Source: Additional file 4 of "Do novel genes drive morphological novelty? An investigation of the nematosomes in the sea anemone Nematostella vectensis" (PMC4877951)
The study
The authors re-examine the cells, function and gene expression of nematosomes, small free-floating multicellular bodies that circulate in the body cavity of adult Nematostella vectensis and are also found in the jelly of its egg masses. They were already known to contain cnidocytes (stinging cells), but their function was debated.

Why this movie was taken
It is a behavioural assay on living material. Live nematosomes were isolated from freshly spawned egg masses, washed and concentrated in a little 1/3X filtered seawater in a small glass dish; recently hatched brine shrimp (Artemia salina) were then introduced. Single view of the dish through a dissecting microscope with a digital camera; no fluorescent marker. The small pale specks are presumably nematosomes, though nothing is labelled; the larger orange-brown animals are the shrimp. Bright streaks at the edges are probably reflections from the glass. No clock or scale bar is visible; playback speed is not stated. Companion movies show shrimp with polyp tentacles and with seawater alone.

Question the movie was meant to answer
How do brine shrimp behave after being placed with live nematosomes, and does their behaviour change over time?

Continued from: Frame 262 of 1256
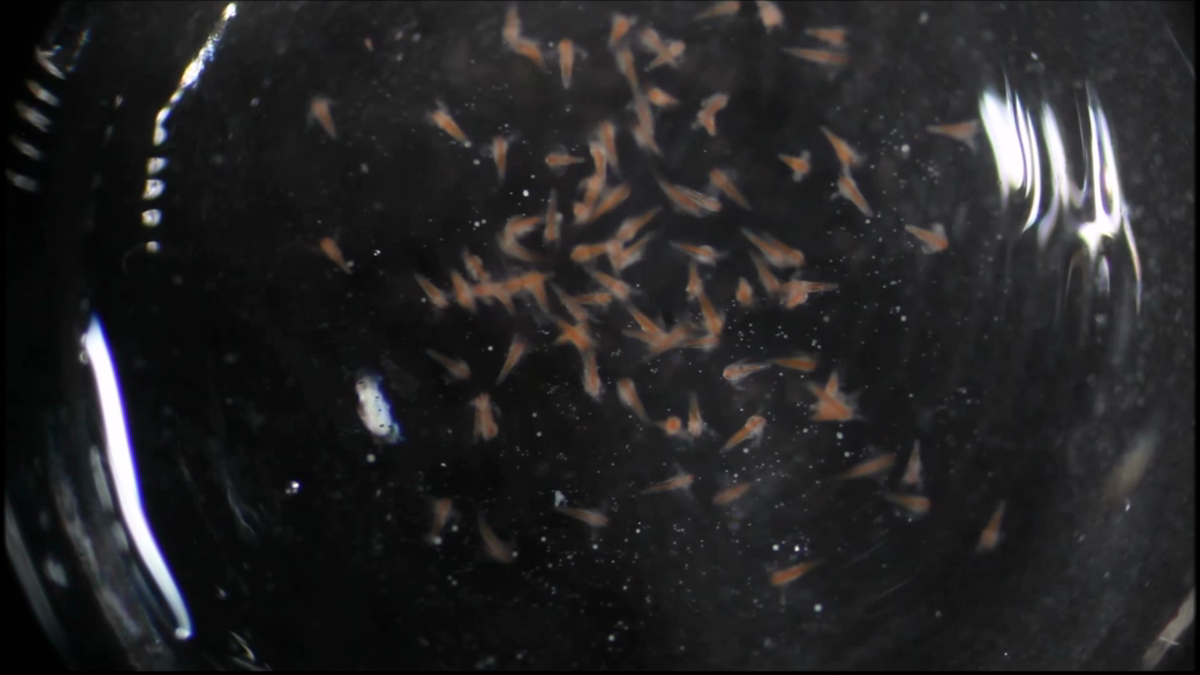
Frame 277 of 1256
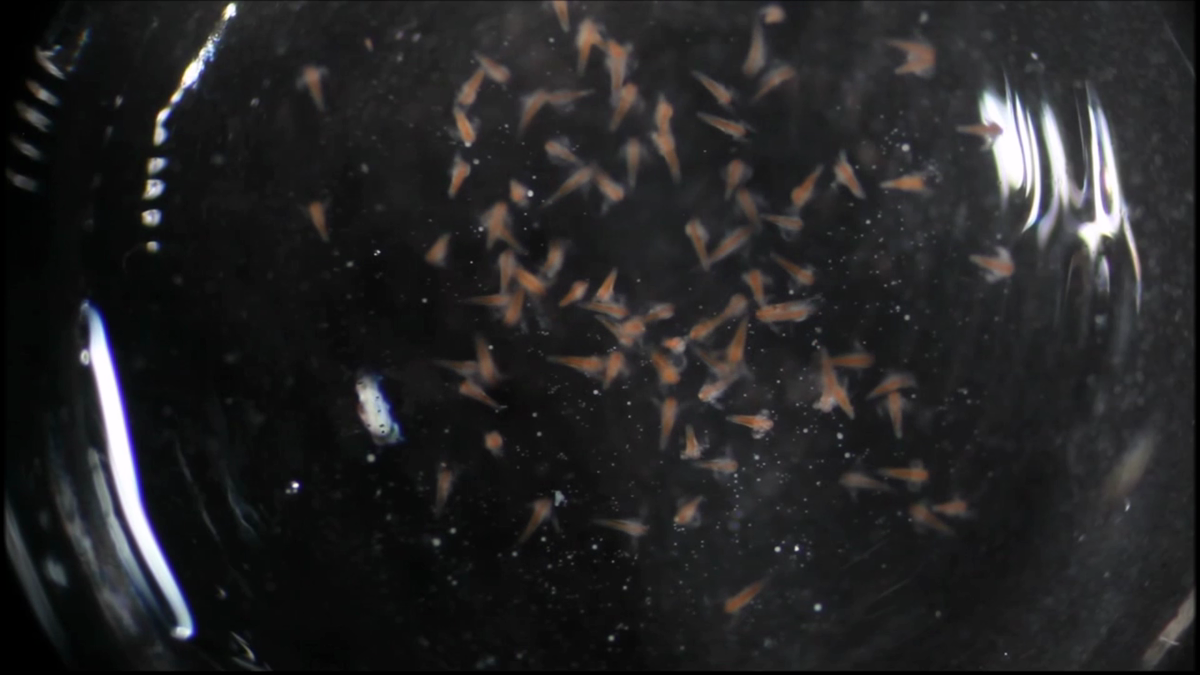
The shrimp keep swimming and spread further, so contact with the presumed nematosomes has still produced no general slowing. The dense knot breaks into scattered animals, opening gaps near its centre, and headings stay mixed, which fits continued antennal propulsion.

The stationary trio remains loosely in place, but it now looks less like a firmly tethered group. The animal seen end-on turns to show its full length, the third changes heading, and its neighbour shifts by part of a body length. Hovering or weak swimming fits this at least as well as entanglement, though a slack thread would also allow it.

Several outlying shrimp also move little, creeping about a body length or less, while central animals change places too quickly to match. That difference could reflect crowding, depth, exposure time or early sting effects.

Specks away from the crowd mostly stay put, whereas about half of those beneath it are displaced, probably stirred by antennal strokes. One conspicuous speck shifts only slightly with a shrimp against it, so I see no sign that it is being carried off.

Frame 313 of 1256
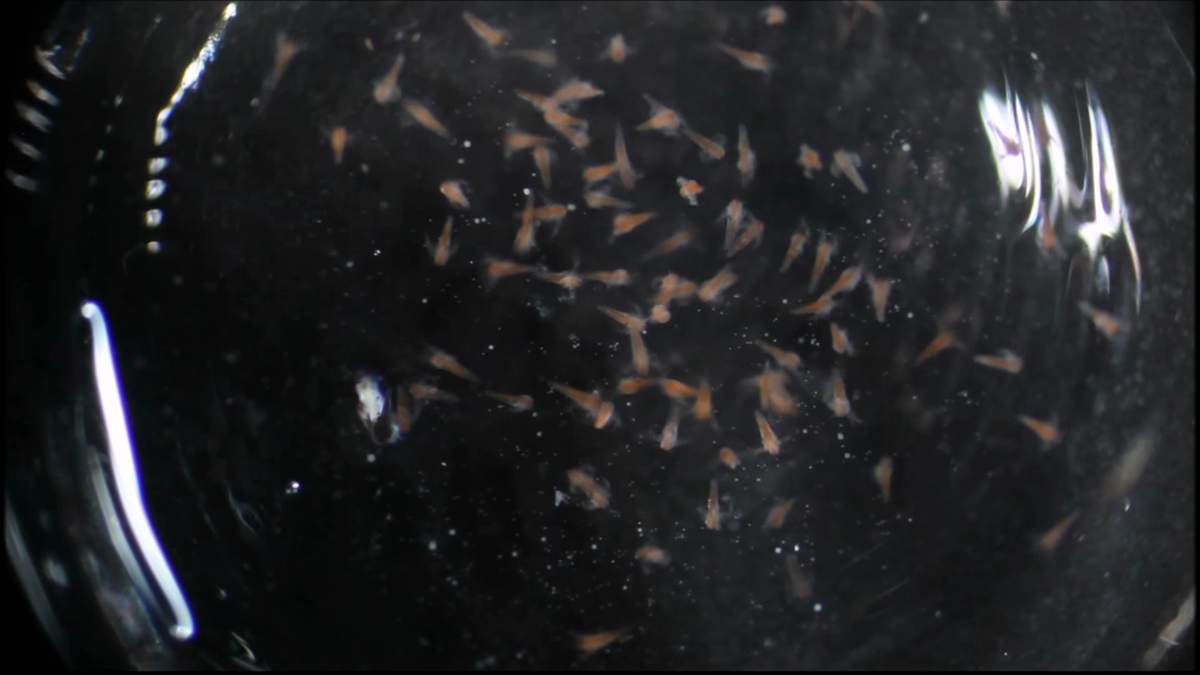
The shrimp remain capable of sustained swimming despite longer exposure to the nematosomes. Outlying animals followed one by one keep a steady course: the lowest travels about three body lengths, and others beyond the crowd cover roughly two or more. This weakens my suggestion that limited movement at the edge was an early sting effect; they were probably just swimming slowly. The crowd also keeps spreading, with some animals reaching formerly empty water.

One shrimp at the lower margin of the crowd is an exception. It stays within about a body length while pivoting slowly, which could mean a tether, weak stroking or hovering. The earlier trio is no longer recognisable as a group, further weakening the case for shared entanglement. Another shrimp appears end-on with its antennae spread, probably swimming vertically.

The swimmers now clearly touch and move presumed nematosomes. Beneath the crowd most small specks are no longer where they lay, and one conspicuous speck is nudged about a third of a body length while it sits at a shrimp's head. That shows contact, but pushing explains it as well as sticking.

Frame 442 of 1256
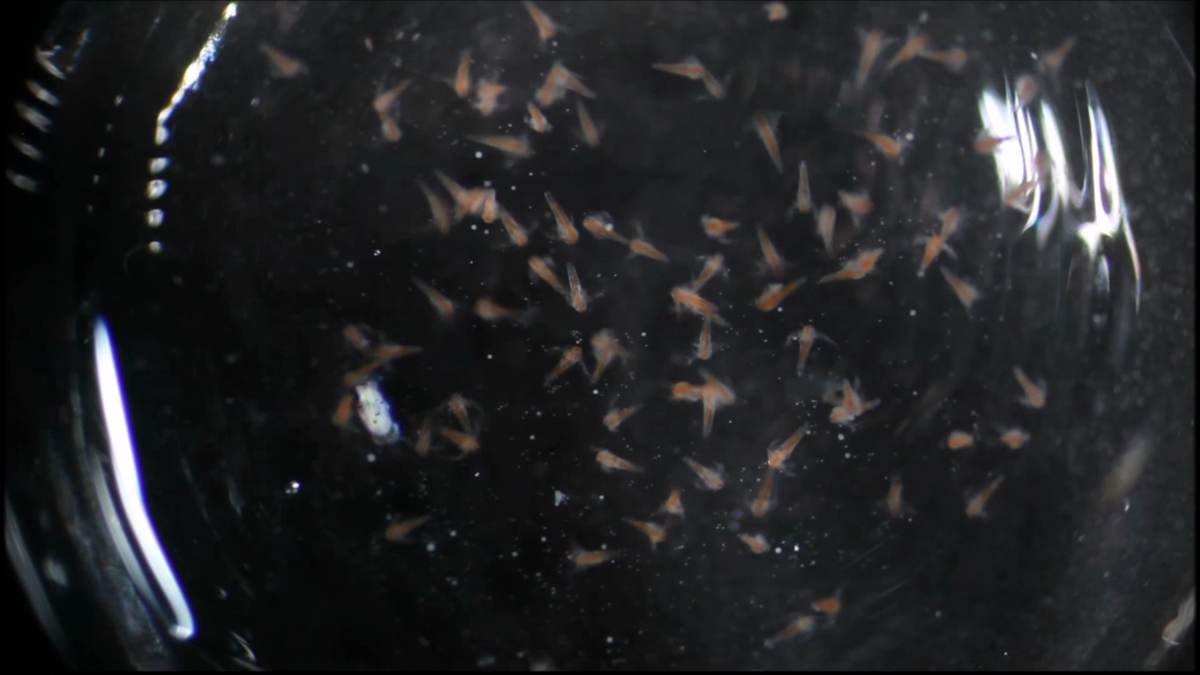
Most shrimp are still swimming under their own power, so longer exposure to the nematosomes has produced no general paralysis. They thin out the central crowd and spread over more of the dish, with mixed headings and constant reshuffling, and several now swim in the formerly sparse water on one side.

Presumed nematosomes are now being moved by the shrimp. One conspicuous speck is struck by a swimmer's head and soon leaves the spot it had long held. Another disappears into a group of shrimp, reappears against one animal's trunk and travels with it, then lies on a second shrimp by the end, more than a body length from where it resurfaced. Sticky or piercing threads would hold a speck this way, but no thread is visible and antennal currents could help.

A few individuals barely travel. Two in the upper middle of the crowd hold nearly the same place for roughly the second half of the interval or longer. A third comes to rest against a paired speck late on and stays there. The pivoting shrimp at the lower margin has left the pale clump beside it, which was there before any shrimp arrived; that argues against a lasting tether.

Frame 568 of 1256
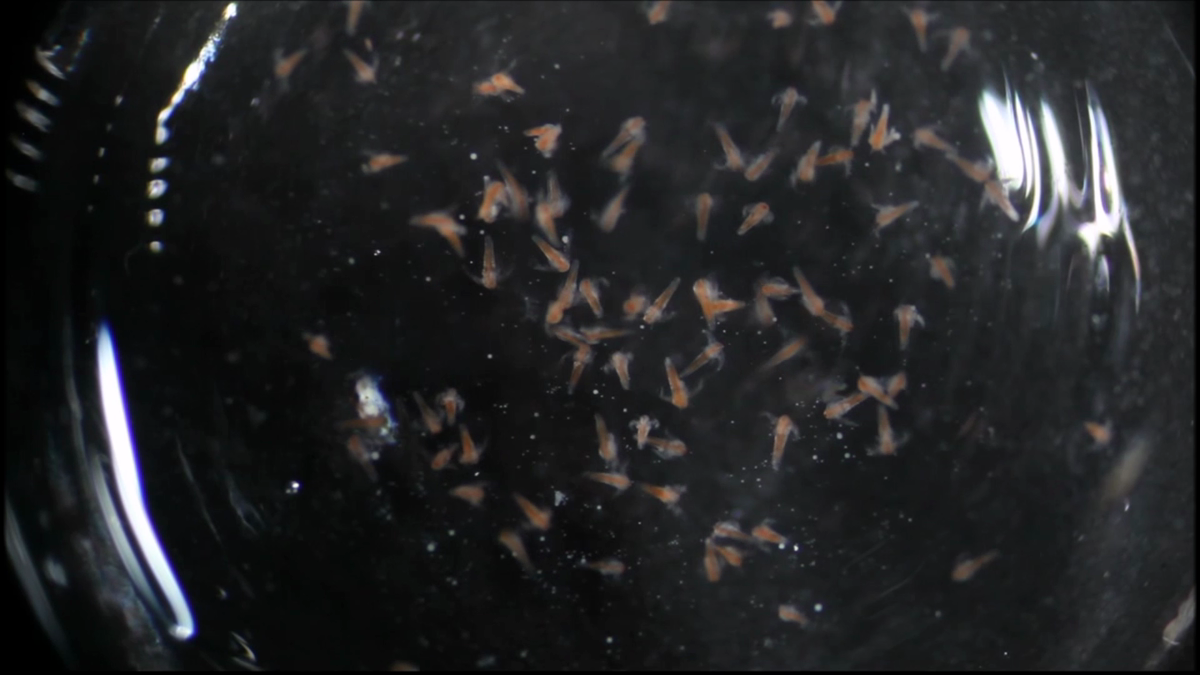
The shrimp population remains mobile, but more individuals now hold station, the first pattern that could be a partial slowing. The outline of the crowd changes less from moment to moment than it did soon after the second delivery, and roughly 15% of the shrimp area now holds still for 30 frames, against almost none then. Most animals still reshuffle, and a star, then a chain of crossing bodies, forms in mid-crowd and comes apart, which argues against sticky clumping there.

One shrimp gives a better case for a tether. It stays beside the paired speck for about 80 frames of this interval, turning until the speck that lay at its antennae lies at its tail, and the speck is dragged roughly half a body length. Several others keep their place without a visible attachment. They look about as sharp as the specks, so they are probably near the floor, where contact is most likely.

A blurrier shrimp, probably higher in the water, also stays put late on with its antennae spread, so hovering can explain some of this. About four gather beside specks at the crowd's lower margin, which could be chance. Specks under the crowd keep shifting; those farther out mostly hold.

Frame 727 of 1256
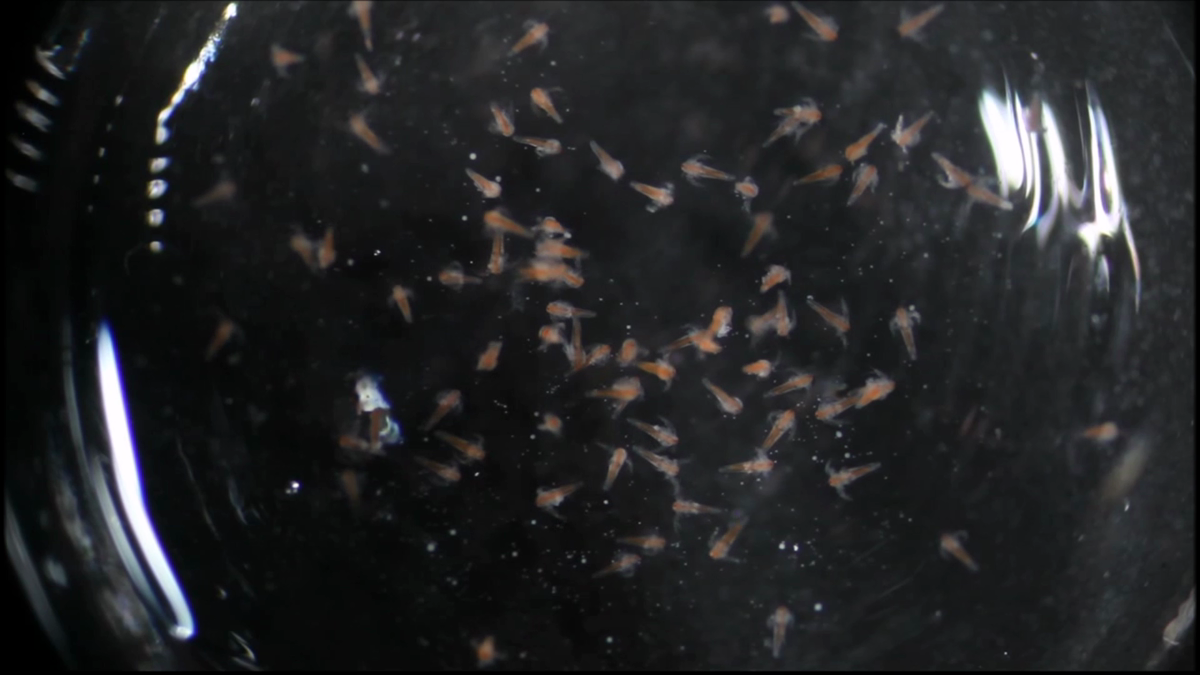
The population appears to be slowing in part: more shrimp are losing net movement while others still swim freely. At least eight can be followed in nearly the same place for most of the interval, both inside the crowd and at its edges. One in the lower middle keeps its place and heading throughout, as does another toward the right. Several in the upper crowd arrive and then stay, sometimes pivoting. Elsewhere, bodies still pile up and separate, a few swim into the empty left side, and the four gathered beside specks disperse, which favours chance over shared entanglement.

One shrimp in mid-crowd now carries a pale, granular clump. The clump appears between it and a visitor that crosses it around frame 680, then stays beside its antennae as it moves and turns after the visitor leaves. Its grains are about the size of single specks, so it is probably a cluster of nematosomes stuck to the animal, though jelly debris is possible and no thread is resolved.

Cnidocyte venom or snagged antennae would reduce travel one animal at a time, as here. In the companion dish of seawater alone, shrimp keep swimming over a similar number of frames, which argues against salinity by itself; crowding could still contribute. Whether splayed antennae still beat cannot be judged.

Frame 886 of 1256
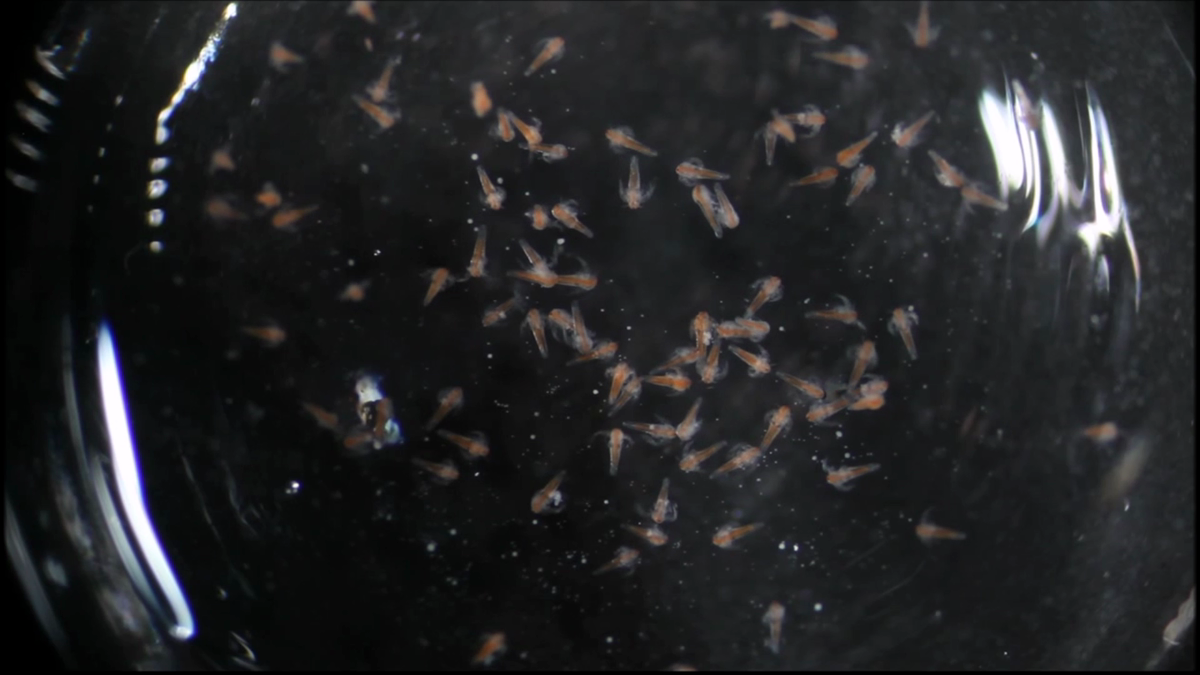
The slowing has spread: most shrimp inside the crowd have now lost net travel, while a minority still swim. Well over a dozen keep their places throughout, including several along the upper right and a lower-right animal beside a loose speck cluster. Others stop during the interval: one in the upper middle settles early and then barely shifts, and a side-by-side pair joins it later. Several swimmers still move in the upper left, so the loss is not uniform.

Crossing bodies now behave differently. The shrimp with the pale clump and a neighbour touching it hold throughout. Around frame 785 a third swims across the clump, swings back and forth over it, and by about 850 lies still against it, whereas earlier stars came apart. This is what a sticky cluster of nematosomes should do to a visitor, but a tired shrimp meeting stalled neighbours could look the same. Toward the right, a shrimp that has long kept its tail at one bright speck swings off it, yet goes no farther.

Many stalled shrimp still pivot slightly with antennae spread, suggesting impaired or ineffective stroking rather than complete paralysis. Venom accumulating through repeated contacts would fit; no thread is resolved. Since shrimp in seawater alone keep swimming, dilute seawater by itself is an unlikely cause.

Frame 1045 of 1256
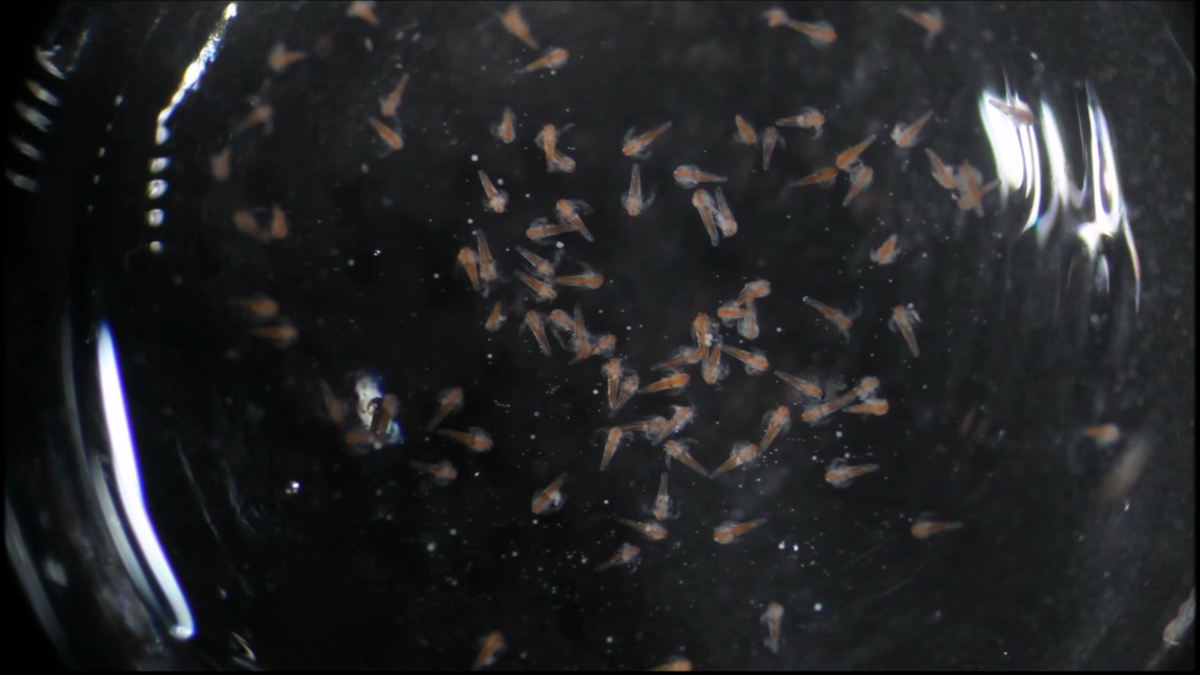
The stalling now looks established: most shrimp in the crowd keep their places and nearly their headings throughout, and none of those I can follow resumes sustained travel. The remaining movement is weaker. One animal in the upper crowd turns around a small loop and ends near where it began, and another creeps sideways until it lies against a stationary neighbour. The freer movers, toward the upper left and top, often look blurred, so they are probably higher in the water. Loss of travel is thus concentrated near the floor, where settled nematosomes lie, although weakened shrimp would also sink there.

The core of stalled shrimp around the pale clump persists, and a second cluster tightens beside it and then holds. The clump had earlier moved with its host, so debris merely lying beneath is unlikely; a stuck cluster of nematosomes is the better reading. The shrimp toward the right swings its tail back to the same bright speck, as a slack tether would allow.

As the shrimp slow, nearly all specks outside the crowd also stop shifting, which supports swimming shrimp, rather than nematosome motility, as what moved them. Antennae remain spread and several animals still pivot, so probable snagging or venom has impaired swimming without proving death.

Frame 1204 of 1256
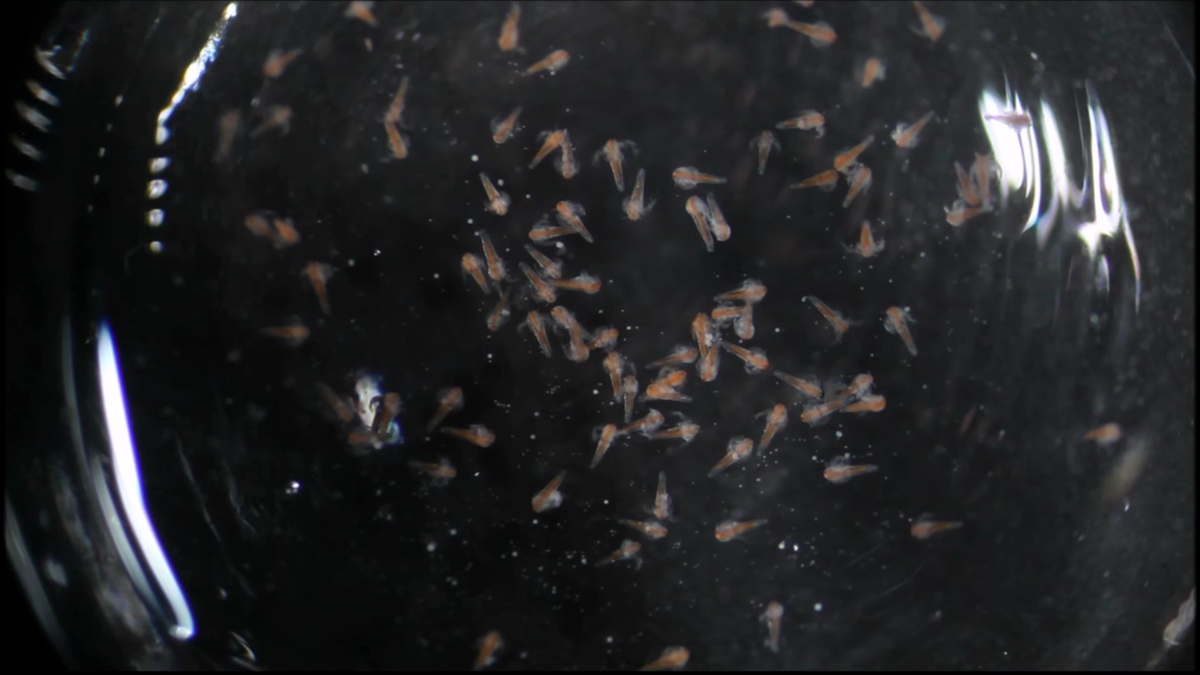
The shrimp have reached a near-standstill, and the few still moving mostly end up joining the stalled ones. Most in the crowd keep both place and heading throughout. One in the upper crowd swings round, slides about a body length, then holds; another in the lower crowd creeps against a neighbour and stays.

The block is not complete. A foreshortened animal toward the upper right brushes past two stationary shrimp and leaves, ending about three body lengths away, so touching a stalled animal does not by itself trap a swimmer. A nearby shrimp pivots with antennae spread, still able to generate force but hardly travelling. A few upper-left animals also keep moving.

The stalled core and its pale clump persist together, as expected if a cluster of nematosomes is stuck there. Gradual stalling fits accumulating snags or venom from cnidocytes. In the companion dish of seawater alone, shrimp keep swimming and spreading over a similar number of frames, so the medium and time by themselves probably do not explain this; that dish holds fewer shrimp, and crowding is not excluded. Threads remain invisible, and stillness here does not prove death.

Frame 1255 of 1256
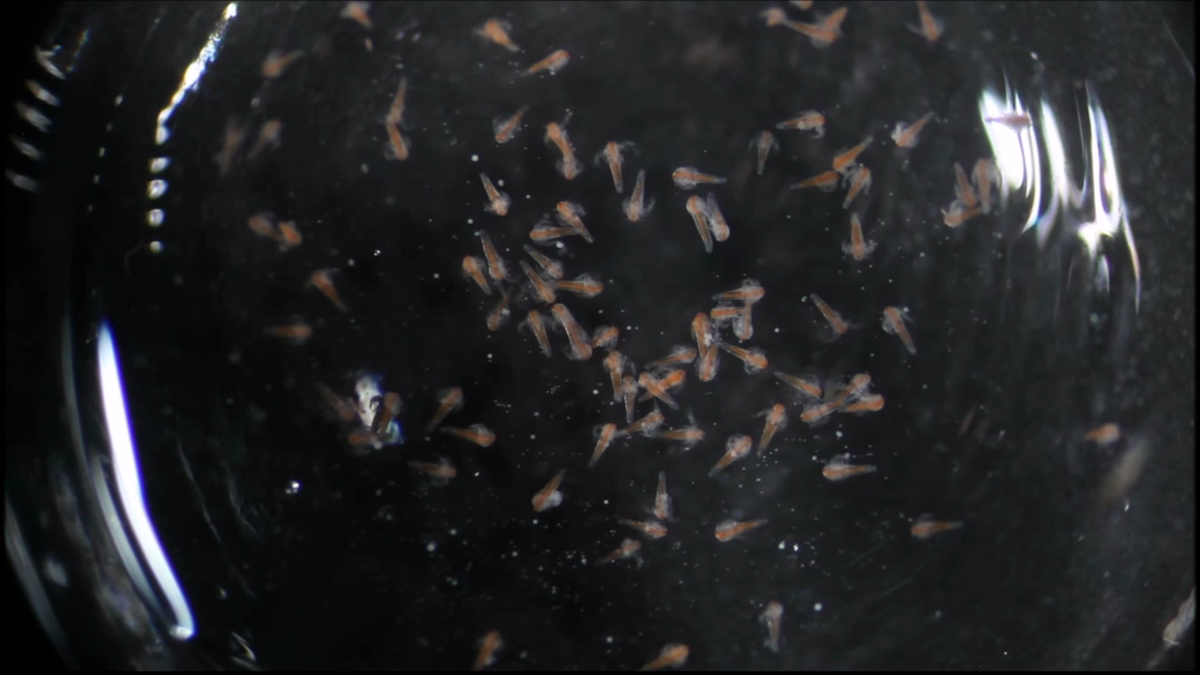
The shrimp finish the movie almost without net travel, though not all are motionless. Most in the crowd keep place and heading throughout, and even the freer animals toward the upper left and top now mostly pivot or shift by less than a body length, so the loss of travel reaches beyond the central crowd.

The remaining movement is weak and local. In the upper crowd, one of a V-shaped pair swings in until the two bodies overlap; a lower-crowd animal turns across its neighbour, forming an X; and the shrimp toward the upper right keeps pivoting on the spot with antennae spread. Some muscle therefore still works in these animals, ruling out complete paralysis for them.

The stalled core keeps its pale clump, the clearest candidate for nematosomes attached to prey, and bright grains lie against several other shrimp, though no thread is resolved. Gradual loss of swimming after sustained early activity fits accumulating cnidocyte snags or venom, probably through chance contact rather than pursuit. Shrimp in seawater alone keep swimming, which favours a nematosome effect over salinity or simple fatigue.

